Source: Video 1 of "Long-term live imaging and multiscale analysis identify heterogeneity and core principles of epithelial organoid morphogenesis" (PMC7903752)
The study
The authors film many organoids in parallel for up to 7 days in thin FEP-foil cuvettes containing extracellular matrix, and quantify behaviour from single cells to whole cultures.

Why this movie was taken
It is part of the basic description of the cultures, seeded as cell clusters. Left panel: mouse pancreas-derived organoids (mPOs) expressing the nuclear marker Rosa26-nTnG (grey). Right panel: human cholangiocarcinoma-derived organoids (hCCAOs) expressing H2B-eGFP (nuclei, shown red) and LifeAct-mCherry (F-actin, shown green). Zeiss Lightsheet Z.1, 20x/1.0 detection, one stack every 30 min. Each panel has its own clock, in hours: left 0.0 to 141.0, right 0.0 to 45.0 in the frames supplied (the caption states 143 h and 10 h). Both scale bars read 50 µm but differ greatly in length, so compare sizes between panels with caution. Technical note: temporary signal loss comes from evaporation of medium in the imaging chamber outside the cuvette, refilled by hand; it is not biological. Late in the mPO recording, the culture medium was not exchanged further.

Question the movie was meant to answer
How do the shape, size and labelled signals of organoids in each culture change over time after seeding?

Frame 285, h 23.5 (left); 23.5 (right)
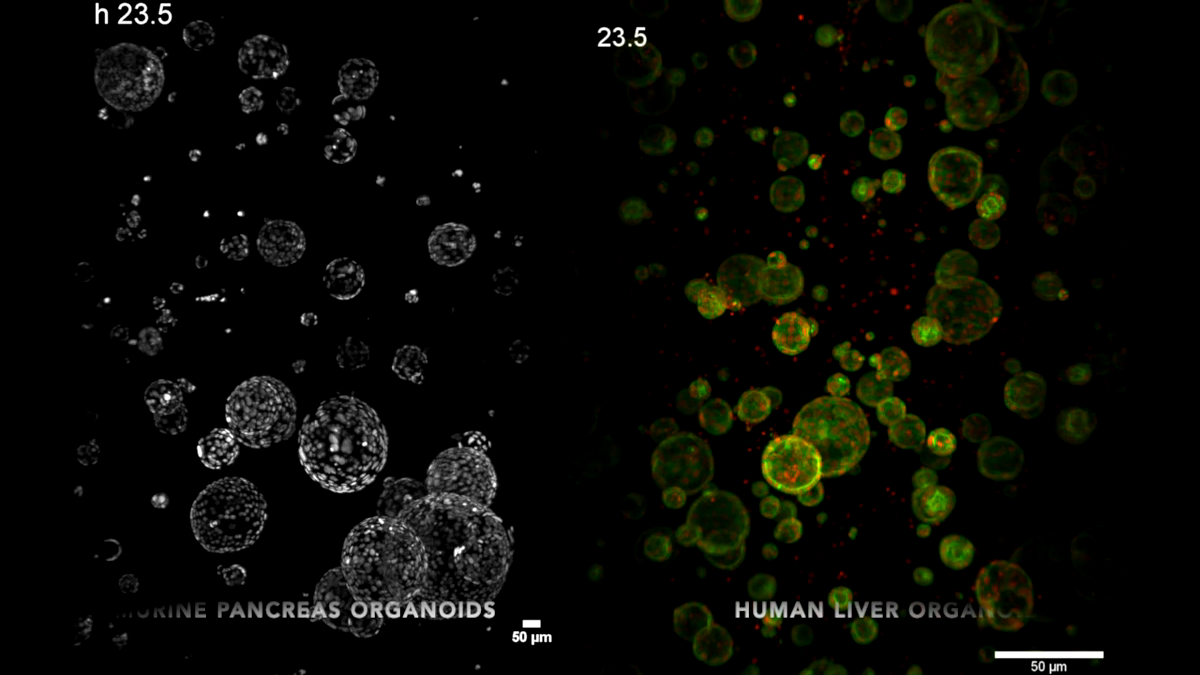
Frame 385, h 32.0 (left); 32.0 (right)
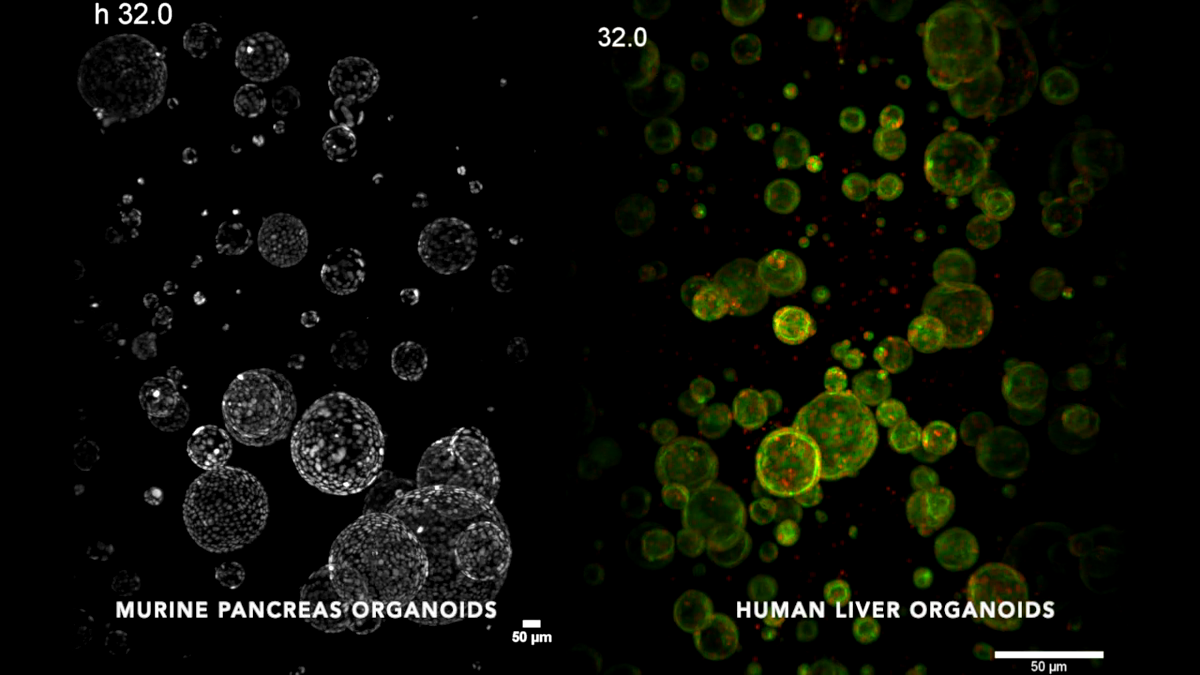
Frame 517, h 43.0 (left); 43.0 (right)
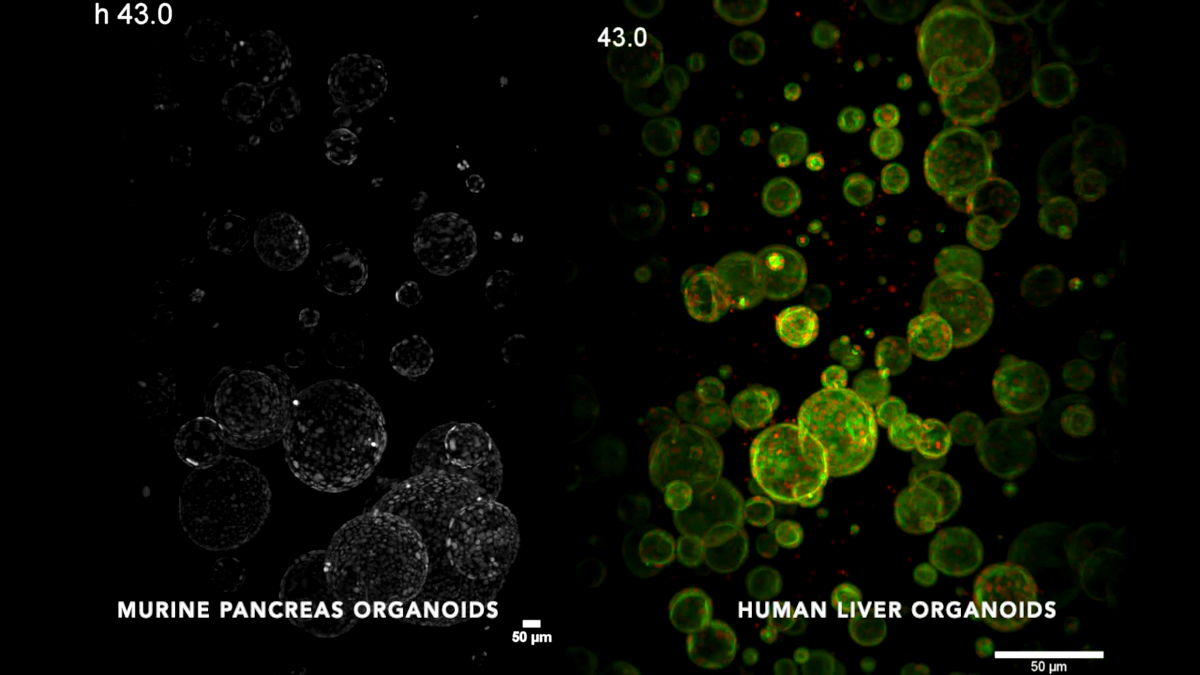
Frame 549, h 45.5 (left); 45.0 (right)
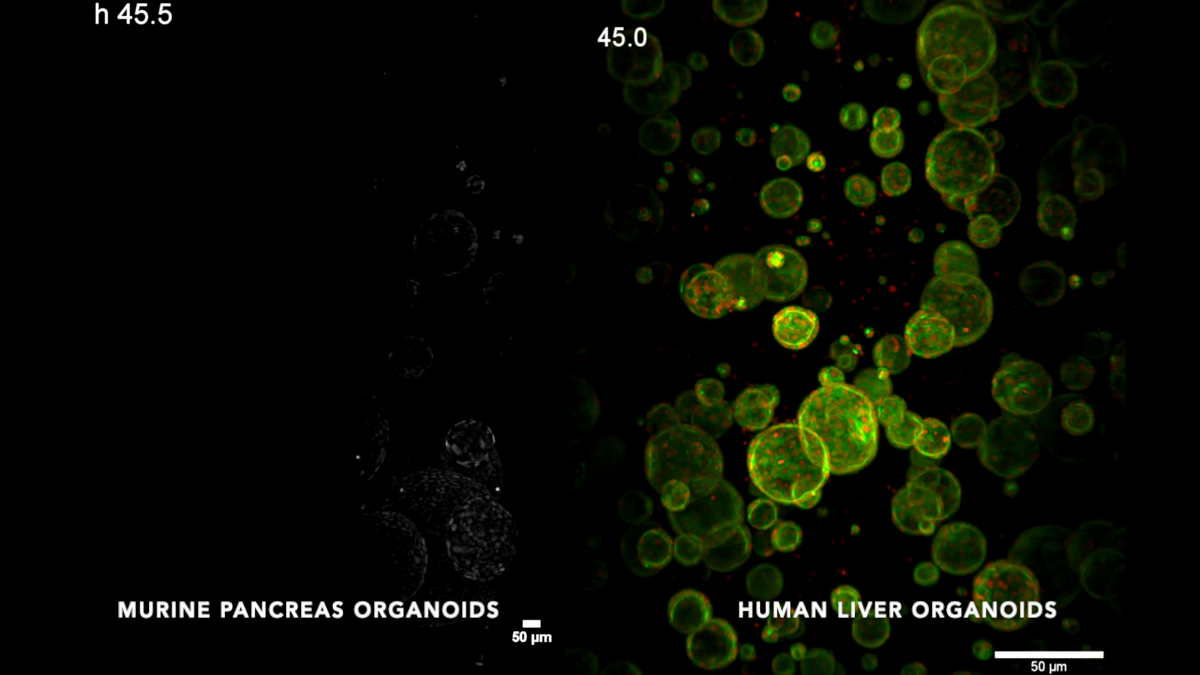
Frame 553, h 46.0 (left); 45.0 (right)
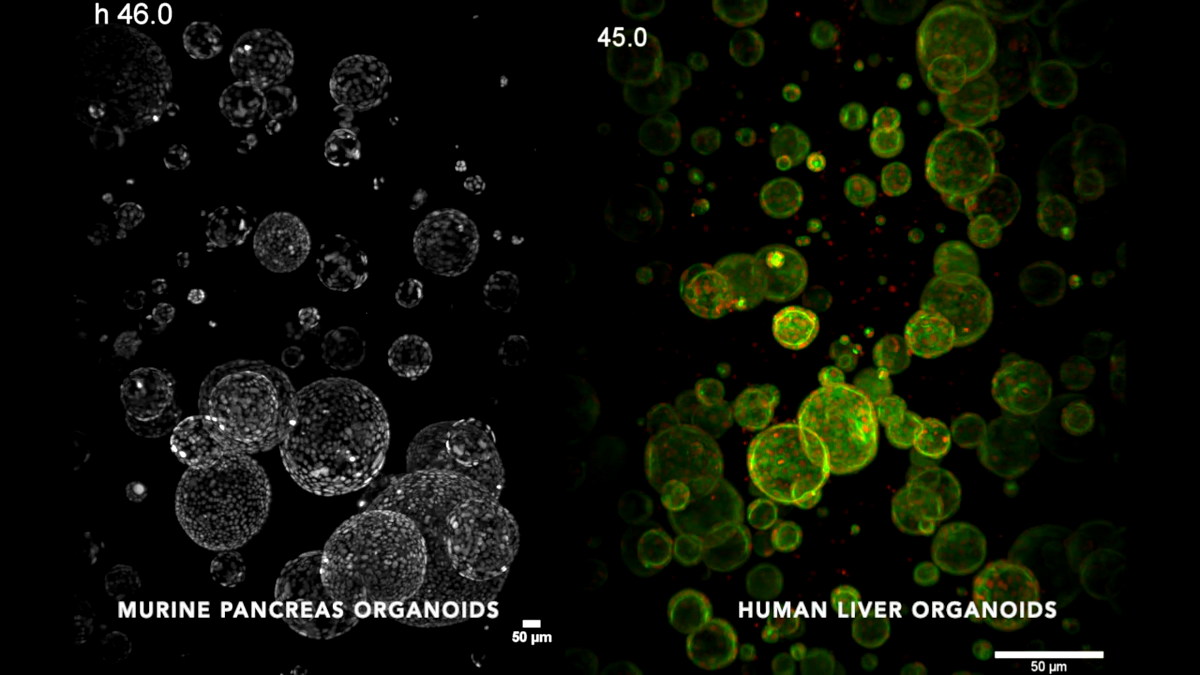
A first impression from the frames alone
One cyst leaks repeatedly, with intervals that lengthen, then shorten, and a late drop that is deeper. Frames and notes: this cyst narrows in single 30-min steps at about 18, 23, 32.5, 65 and 95 h, then again near 106 and 110 h. Nuclei crowd at each drop and the shell refills over hours. The gaps are about 5, 9.5, 32, 30, 11 and 4 h. Early drops are about one eighth to one seventh of the width, and the 95 h drop exceeds one quarter. Established: fluid-filled epithelial cysts can rupture under pressure and reseal. Inference: the changing interval could report changing secretion, wall compliance or junction strength in one epithelium, so the cyst may act as a relaxation oscillator that later fails. Events hidden in the two dark intervals could alter the sequence.

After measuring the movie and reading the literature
One organoid repeatedly deflates and refills, irregularly
One hollow ball of mouse pancreas cells abruptly shrank six times between 18 and 95 h, each time losing an estimated third to half of its volume and then regrowing, a behaviour the source paper already describes as "size oscillation", though five of the six came before the 80 h at which its three plotted organoids started.

Leakage is not tested here: there is no luminal dye, junction marker or 3D volume for this cyst. What is seen is one isolated pancreas cyst that swells for hours, loses diameter between two stacks, and swells again.

Tracked at every time point, it drops at 18, 23, 32.5, 65, 76 and 95 h, then in two-frame steps at 106-106.5 and 109.5-110 h. Drops are 11-23% of diameter against step noise near 1%. The first reader listed seven of the eight; the 76 h event was missed because the cyst was dim beforehand. The gaps are 5, 9.5, 32.5, 11, 19, about 11 and 3.5 h: irregular, with one long pause. The 95 h drop is deepest, but depth shows no trend.

The six drops through 95 h are not an instrument effect. No validly tracked neighbour (six or seven) fell more than 2% with them, no frame-difference jump marks the drop frames, and three edge thresholds agree. Nuclear signal is kept as the outline contracts. However, the whole image changes at 96.0 h, so the partial rebound at that frame is not counted, and a neighbour drops at the same 106.5 h step. Video 6 shows one such collapse in 3D, but in what appears to be a neighbour of this same culture; there is no independent repeat.

The best explanation is osmotic filling, leak and resealing, which is the source paper's own account. It plots seven events in one organoid with irregular gaps (Fig. 4), counts up to six in bright field and models break, leak and reconnect. Hydra spheroids show a related cycle that changes period and amplitude.

Two things remain. The paper reports no light-sheet events before 80 h in its three analysed organoids; this cyst had five. And refilling slows severalfold after 65 h, while the 32.5 h pause coincides with a rise in visible nuclei from about 50 to 118. That fits the paper's model, in which wall growth relieves tension. But an 18.5 h quiet stretch later has no such rise, the counts come from a projection and fall artificially after collapses, and the paper found no correlation with cell number. I give this reading 20%.

A relaxation oscillator with a fixed trigger is not supported: drops start at 55-97 px, and the 95 h drop follows hours of shrinkage. The late drops overlap the degeneration dated by the authors to about 100 h.

Not every supplement was opened; S6 and Fig. 5 are the main gaps. Verdict: real, with corrected timing; one further, earlier case of a phenomenon the source reports.

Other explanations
1. Stage shift, missed or spliced stack, refill of the imaging chamber: excluded as general cause by stable neighbours and no frame-difference jump at drop frames. <3%. The 76 h drop ends a local dimming, so its size is less certain, though the outline is visible on both sides.

2. Rotation of a non-spherical cyst: against, both axes shrink, nuclei crowd and brightness rises. <3%.

3. Active contraction without leakage: not excluded; slow refill over hours argues against simple contract-relax. About 7%.

4. Degeneration only: cannot explain the five drops at 18-76 h during net growth. Likely contributes from about 90 h (slow shrinkage; cyst B drops at the same 106.5 h step; C and E shrink from ~110 h). The paper dates degeneration to about 100 h.

5. Culture-medium exchange (every 48 h) as trigger of the 95 h drop: exchange times are not given. The culture-wide image change at 96.0 h and cyst F's step at 96 h suggest handling then, one hour too late to cause the 95.0 h drop unless timing is misjudged. Untested; about 10% for that single event, and no bearing on the others.

6. Duct rupture or fusion with a neighbour: none seen at the six drops through 95 h. <5%.

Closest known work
PMC7903752 (source, opened) is the nearest: same culture type, same event, same proposed mechanism, repeated irregular events in one organoid. What is left as new: light-sheet drops at 18-76 h in one further organoid, and per-cycle refill rates with one long pause.

PMC8664257 (Hydra spheroids, opened): osmotic inflation-rupture cycles in which one tissue switches from large slow to small fast cycles. Differs: organism, hypotonic driver, and the switch marks mouth formation.

PMC12238380 (lumen fusion in MDCK, pancreatic spheres, epiblast; opened by keyword): only collapse is epiblast after injection.

PMC12807866 (pancreatic organoids, permeability and proliferation shape lumina; abstract only): same balance, about lumen shape.

PMC6773445 (otic vesicle hydraulic feedback; abstract only): no repeated rupture in the abstract.

Ruiz-Herrero et al. hydraulically gated oscillations: known only through citation in the source; not found by search.

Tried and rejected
First tracker lost the outline 74.5-107.5 h; replaced with a bounded radius.

Multi-cyst run gave false drops, not used: A at 44-45 h (dark interval), D at 29-45 h (lost contour). Among neighbours only E's 19 h drop was checked closely by eye; the others are tracker output, so I make no claim about how common early drops are.

Fixed diameter trigger: rejected (55-97 px). Fixed nuclear spacing: not supported, not excluded. Monotonic deepening: rejected. Hidden event 42-45.5 h: none above noise. Hidden event 71.5-75.5 h: the drop is at 76.0 h.

The 95.5 to 96.0 h rebound: set aside because the whole image changes at that frame. Absolute µm not given because the scale bar is doubtful.

